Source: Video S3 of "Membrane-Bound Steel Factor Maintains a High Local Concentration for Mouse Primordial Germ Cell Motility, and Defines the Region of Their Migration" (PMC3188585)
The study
Primordial germ cells (PGCs), the precursors of eggs and sperm, arise in the allantois, outside the embryo proper. Steel factor, a signal made by cells around them, exists in membrane-bound and soluble forms. The authors use mutant mouse embryos, cultured embryos and isolated cells to ask what each form does for PGCs.

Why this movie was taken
It is the homozygous mutant in a set of three genotypes (wild type, Steel d/+ and Steel d/d). Steel d/d (Steel-dickie) embryos make only soluble Steel factor. An E7.5 embryo carrying Stella-GFP was cut sagittally and one half cultured at 37°C, with no added Steel factor described for this movie. Green is GFP under the Stella promoter, which marks PGCs; the paper does not explain other green signal. The grey image shows the tissue. Single panel, confocal; anatomy and orientation are not labelled. The printed clock runs from 0 to 5.902 h over 59 frames, about 6 min apart (the methods say 5 min). Scale bar 100 µm.

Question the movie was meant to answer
How do PGCs behave over about 6 h in an embryo without membrane-bound Steel factor, in position, movement and arrangement relative to one another?

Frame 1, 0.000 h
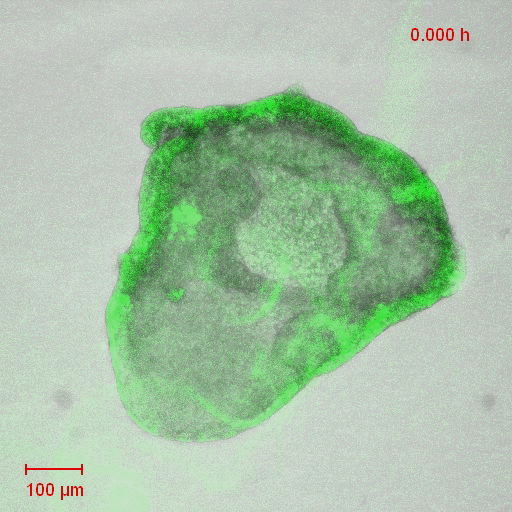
Primordial germ cells (PGCs) in an E7.5 mouse embryo normally gather near the base of the allantois, at the posterior end, after BMP signals have set them aside from the epiblast. From other work, they then become motile and move into the endoderm that forms the hindgut. Throughout, they carry the receptor c-Kit, and the cells around them make its ligand, Steel factor. The membrane-bound form stays on those neighbours and can give a local, lasting signal, while the soluble form can diffuse. This Steel d/d half-embryo makes only the soluble form, so the culture tests whether PGCs can move and disperse without the ligand held on neighbouring cells.

At the start, the likeliest PGCs, bright for Stella-GFP, form a tight cluster about 50 by 70 µm just inside one flank of the embryo, probably the posterior, allantoic side. Its core is too dense to count cells, but a few cell-sized spots fringe one edge, and a smaller group sits roughly 140 µm away. This one frame cannot show whether those outlying cells have migrated. Signal also follows the outer tissue layer and some internal folds; its continuous, sheet-like distribution suggests autofluorescence or background in visceral endoderm rather than PGCs, though the source is unconfirmed.

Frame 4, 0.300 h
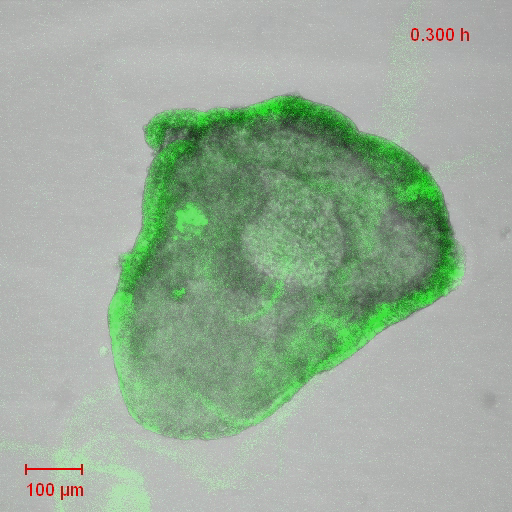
The half-embryo is contracting or settling slightly, and this carries the PGCs part of the way they move. Over these 18 minutes the main Stella-GFP cluster shifts roughly 10 µm inward, away from the flank, while the flank beside it and the top edge of the embryo move inward by about half as much. Wound contraction after the cut, or relaxation in culture, probably drives the shared part. The rest could be deeper tissue moving more than the surface or a short collective shift of the PGCs; motile PGCs could cover this distance, so the comparison does not exclude active movement.

The cluster itself looks a little more compact: its core lies closer to the few cells fringing its lower edge, the edge facing the smaller group, and none visibly leaves. The smaller group stays together at about 135 µm. The wall of the internal cavity on the PGC side advances by about 10 µm and the cavity loses contrast, so a small tilt or focus change could also be closing the gaps. It is too early to say whether lacking membrane-bound Steel factor keeps these PGCs from dispersing.

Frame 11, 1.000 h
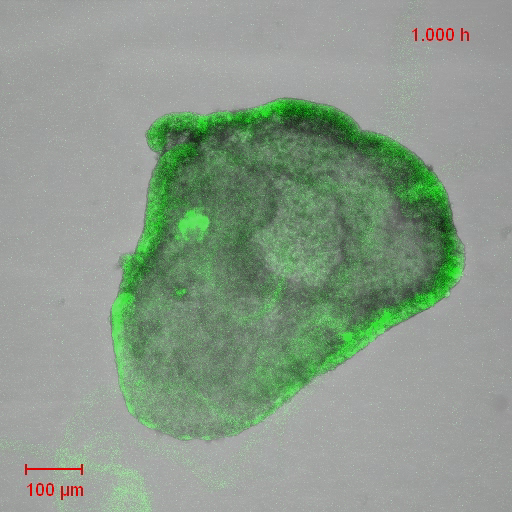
The PGCs stay together for these 42 minutes, and the main Stella-GFP cluster rounds up instead of shedding cells. Its ragged outline becomes a smooth dome, and the spots along its inner fringe blur into short projections continuous with the core. PGCs adhering to one another could do this, as could squeezing by surrounding tissue. The fringe also dims, as does signal elsewhere, so some cells may simply be leaving the focal plane.

The cluster moves only about 10 µm, again in step with the nearby flank and upper edge, so most of this is still passive transport. The smaller group barely moves and shows less signal; the gap closes to about 120 µm, probably because the upper tissue is settling. The cavity wall facing the PGCs gradually advances by roughly 20 µm, consistent with tissue relaxing into the space or a changing optical section. Limited dispersal fits weak local Steel signalling, but one hour without a wild-type comparison cannot establish it.

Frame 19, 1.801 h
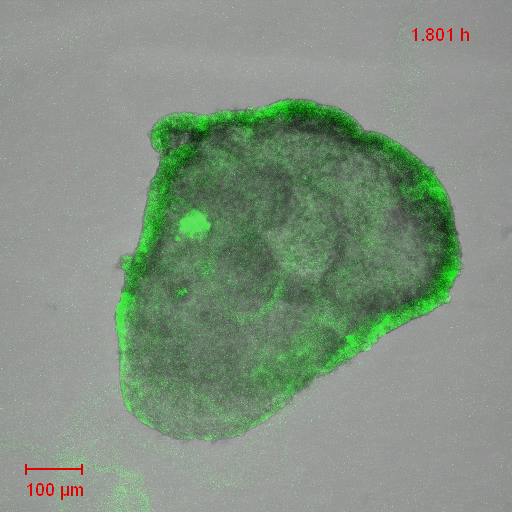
The PGCs stay put and stay together: the main Stella-GFP cluster shifts by no more than a few micrometres in 48 minutes, and the smaller group holds its place about 120 µm away. The lower part of the adjacent flank still draws in by about 10 µm, so tissue contraction now passes the PGCs by more than it carries them.

Within the cluster, the clefts between the short projections gradually fill, leaving a compact mass about 50 µm across. PGCs rounding up against one another could produce this, as could tissue compression or a focus drift. A single spot, about one cell wide, becomes distinct at the cluster's edge but remains beside it, so this is not clear dispersal.

The cavity keeps narrowing as its PGC-facing wall advances another 20 µm or so, showing that the surrounding tissue is still remodelling or settling. Little net PGC movement fits weak motility without membrane-bound Steel factor, in which soluble ligand may give too little local c-Kit signalling, but damage from cutting or culture remains possible.

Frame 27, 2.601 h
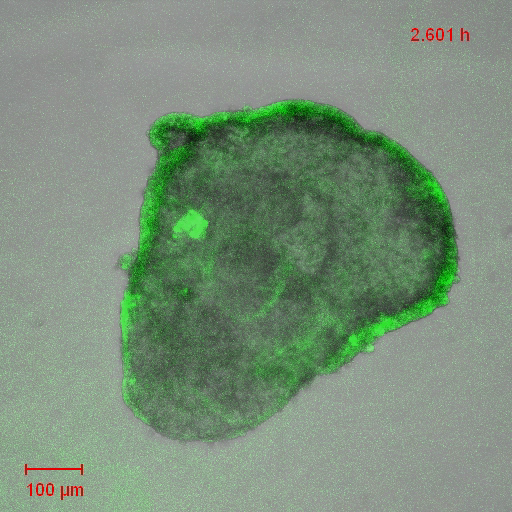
The PGCs are changing their arrangement within the main cluster without dispersing. The Stella-GFP mass loses its smooth dome over these 48 minutes, becoming angular, with small dim gaps inside and a lobe on its lower, flank-facing side. The single spot there stays within about a cell's width and ends nearly continuous with that lobe, so it has not migrated away. The PGCs may be shifting or protruding locally while still adhering to one another, though a small focus change could also reveal the gaps. The compaction described earlier was therefore not a steady, one-way process.

The cluster's centre moves only about 5 µm, now toward the flank. The flank beside it also reverses and bulges outward by 5-7 µm, enough to carry the PGCs that far. Lower down, the flank still draws in by about 5 µm and the cavity narrows further, so the embryo is changing shape rather than contracting everywhere. The smaller group shrinks by roughly a third and fades but remains about 120 µm away. The main cluster keeps its signal, so general bleaching is unlikely; PGC loss, reduced GFP or movement out of focus could explain the fading. Local shape change without net travel suggests that soluble Steel factor alone may not support effective migration here.

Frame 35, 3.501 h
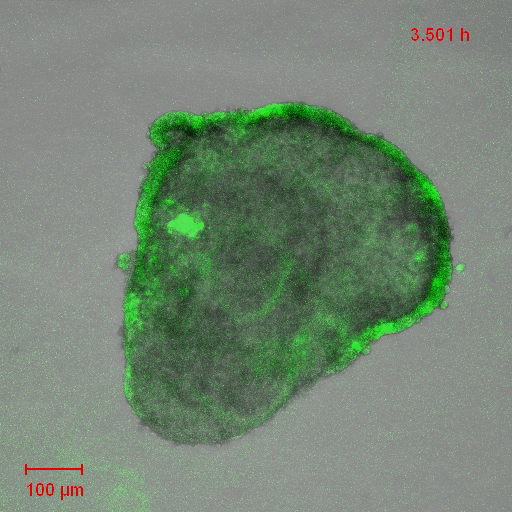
The PGCs remain one cohesive group, but the main Stella-GFP cluster flattens and lengthens along the axis toward the nearby flank. Its earlier side spot is now absorbed into the flank-facing end, so that cell, if it was one, did not leave. The cluster's centre moves about 10 µm toward the flank, which bulges outward by about as much; tissue deformation can therefore explain both the drift and perhaps the stretching.

Small, dimmer spots gradually become clearer within about 20-30 µm of the cluster, mainly on its upper, flank-facing side. They could be PGCs loosening from the group, but none can be traced out of the core. Speckled signal also appears behind the flank below the cluster, and cell-sized spots become distinct just inside the opposite edge, too far away to have come from the cluster. Signal emerging at three separate places makes a changed optical section or altered outer tissue at least as likely as PGC dispersal. The smaller group stays faint, still about 120 µm away.

The opposite edge draws in by about 10 µm, the cavity nearly disappears, and a few rounded bodies sit outside that edge, possibly shed cells. Culture stress thus remains an alternative to weak Steel signalling for the PGCs' poor dispersal.

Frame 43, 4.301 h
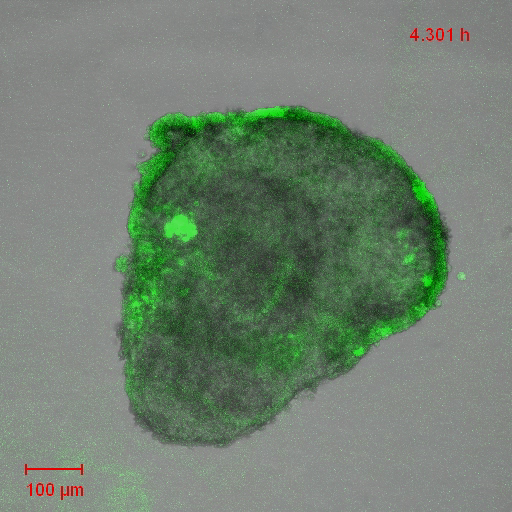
The PGCs rearrange inside the main cluster but still do not disperse. The lengthened Stella-GFP mass briefly splits into two lobes separated by a cleft, which closes by the end of these 48 minutes and leaves a rounder group. PGCs probably shift contacts while staying attached, although focus changes could contribute. The cluster moves about 10 µm, mostly toward the flank, which again bulges outward by as much, so tissue deformation can account for the movement.

The dim spots nearby do not spread outward and the upper flank-facing one fades, weakening the idea that PGCs were loosening from the group. A cell-sized spot becomes distinct about 60 µm below the cluster, but it cannot be traced from there. The smaller group remains faint.

The outer layer becomes ragged along the flank, where its continuous signal breaks into scattered spots. Endoderm remodelling, stress or a changed optical section could explain this; these spots are not necessarily PGCs. Local rearrangement without net travel still fits poor migration with soluble Steel factor alone, but declining tissue health remains possible.

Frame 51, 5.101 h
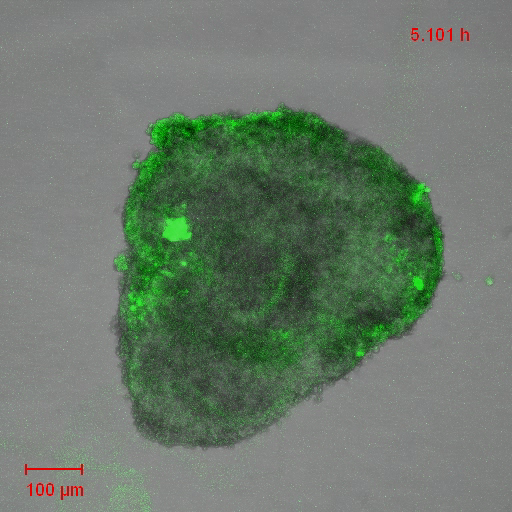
The main PGC cluster still does not disperse, while the tissue layer around the embryo deteriorates or reorganises. The Stella-GFP mass becomes more compact and angular, about 50 by 45 µm, as its scalloped edge fills in, probably because adherent PGCs shift their contacts. It moves 5-10 µm toward the flank, which again bulges by about as much, so there is no clear active travel. The spot about 60 µm below it stays within a few micrometres of its place.

Along the top and opposite side, the outer layer, presumably visceral endoderm, gradually loses its smooth, continuous signal, and one bright patch there becomes knobbly and protrudes outward. Cells may be rounding up, blebbing or loosening, although a more tangential optical section could also blur the layer. A bright spot beneath the opposite edge moves inward by 10-15 µm, largely with that retracting edge; its identity is unknown. The PGCs' immobility still fits missing membrane-bound Steel factor, but worsening tissue condition makes late immobility weaker evidence.

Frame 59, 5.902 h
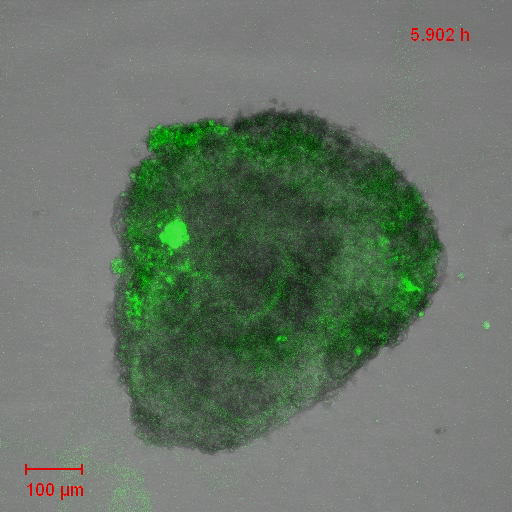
The main PGC cluster ends the culture as it began, as one cohesive group near the same flank. Over these 48 minutes its Stella-GFP outline grows scalloped, then fills into a rounded mass about 50 µm across, so the earlier compaction was again reversible; PGCs probably keep adjusting shape and contacts without separating. The cluster drifts about 10 µm, but only about 3 µm of this is toward the flank. Most is away from the top edge, which settles by about 7 µm, so sinking tissue can explain much of it. The spot below it fades into dim neighbouring signal rather than travelling away.

The presumed visceral endoderm changes more. Beside the PGCs, a pale, unlabelled swelling lifts about 15 µm outside the flank while the labelled layer beneath hardly moves, so this late bulge is probably blebbing or fluid swelling that does not carry the PGCs. The layer's signal also breaks along the top and opposite edge, where unlabelled tissue now forms the rim. Cells may be detaching, swelling or rearranging, or the optical section may have shifted. The bright spot inside the opposite edge elongates and moves inward 15-20 µm, more than that edge retracts, but its identity remains unknown.

Persistent clustering fits a need for membrane-bound Steel factor in PGC motility, with the embryo's own soluble ligand insufficient. Other genotypes and treatments must show whether culture damage explains it instead.

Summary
PGCs carry c-Kit, and neighbouring cells supply Steel factor. This Steel d/d half-embryo makes only the soluble form, so its PGCs lack ligand held on adjacent cell surfaces. The presumed PGCs, brightest for Stella-GFP, start as a tight cluster with a loose fringe near one flank, with a smaller group about 140 µm away (0 h). By 1.0 h the fringe merges into a compact mass, which then changes outline (angular at 2.6 h, briefly two-lobed before 4.3 h, rounded at 5.9 h) without visibly dispersing. The PGCs probably shift contacts while staying attached. The cluster first moves inward, about half of this shared with its flank. It then drifts about 35-40 µm between 1.0 and 5.9 h, mainly from about 2 h on, as that flank bulges outward by at least as much and the top edge settles, so tissue movement can explain most of the drift. The smaller group fades in place. The cavity closes by about 3.5 h, and the outer layer starts to fragment along the flank at about that time, so the late hours probably combine PGC behaviour with tissue stress.

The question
Partly answered. Without membrane-bound Steel factor, the main PGC group stays clustered near its original flank for 5.9 h. At this stage PGCs normally cross the mesoderm to the surface endoderm (PMC12409985), but this group gets no closer to the flank's outer edge: the gap from its centre is about 80-85 µm at 0 and 1.0 h and about 90-100 µm at 5.9 h. No cell can be followed leaving it; the frames at 0, 1.0, 2.6, 4.3 and 5.9 h show this best. Those up to 2.6 h, before the outer layer breaks up, are the strongest evidence. Individual cells are unresolved, so movement within the cluster or out of focus could be missed.

The study's companion movies support poor motility. Wild-type PGCs (Video S1) stay visibly separate, and one travels roughly 100 µm in about 4 h. Another d/d embryo without added ligand (Video S4) also draws its PGCs into a denser mass. With 200 ng/ml soluble Steel factor (Video S5), d/d PGCs leave a similar cluster, with separate spots around it rising from about 5 to 15 or more, although that embryo's outer layer also deteriorates. Culture damage alone therefore does not explain clustering. The result suggests that the embryo's own soluble ligand is too scarce locally, rather than soluble ligand being unable to act. These are single embryos.

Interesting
1. The cluster compacts, opens and compacts again (1.0-5.9 h). PGCs may still protrude and swap neighbours yet fail to separate, placing the defect in detachment or directed travel. Confidence is low to moderate because focus changes could mimic this. Z-stacks with a membrane marker, plus E-cadherin blocking, would test it.

2. The smaller group shrinks and fades from 0 to 2.6 h and is barely detectable after about 4 h, while the main cluster stays bright, which argues against simple bleaching. Isolated PGCs may die sooner or lose Stella expression, or simply leave focus. Confidence is low. Z-stacks with a live caspase reporter, then staining for PGC markers, would separate these.

3. Spots emerge inside the opposite edge from about 2.5 h and are distinct by 3.0 h, before the outer signal there breaks up; a brighter one seen by 4.3 h is elongated by 5.9 h. They could be dying or displaced endoderm cells, or less likely stray Stella-positive cells. The change is clear; its cause is not. Spectral imaging, a GFP-negative littermate, and endoderm and death markers would tell.

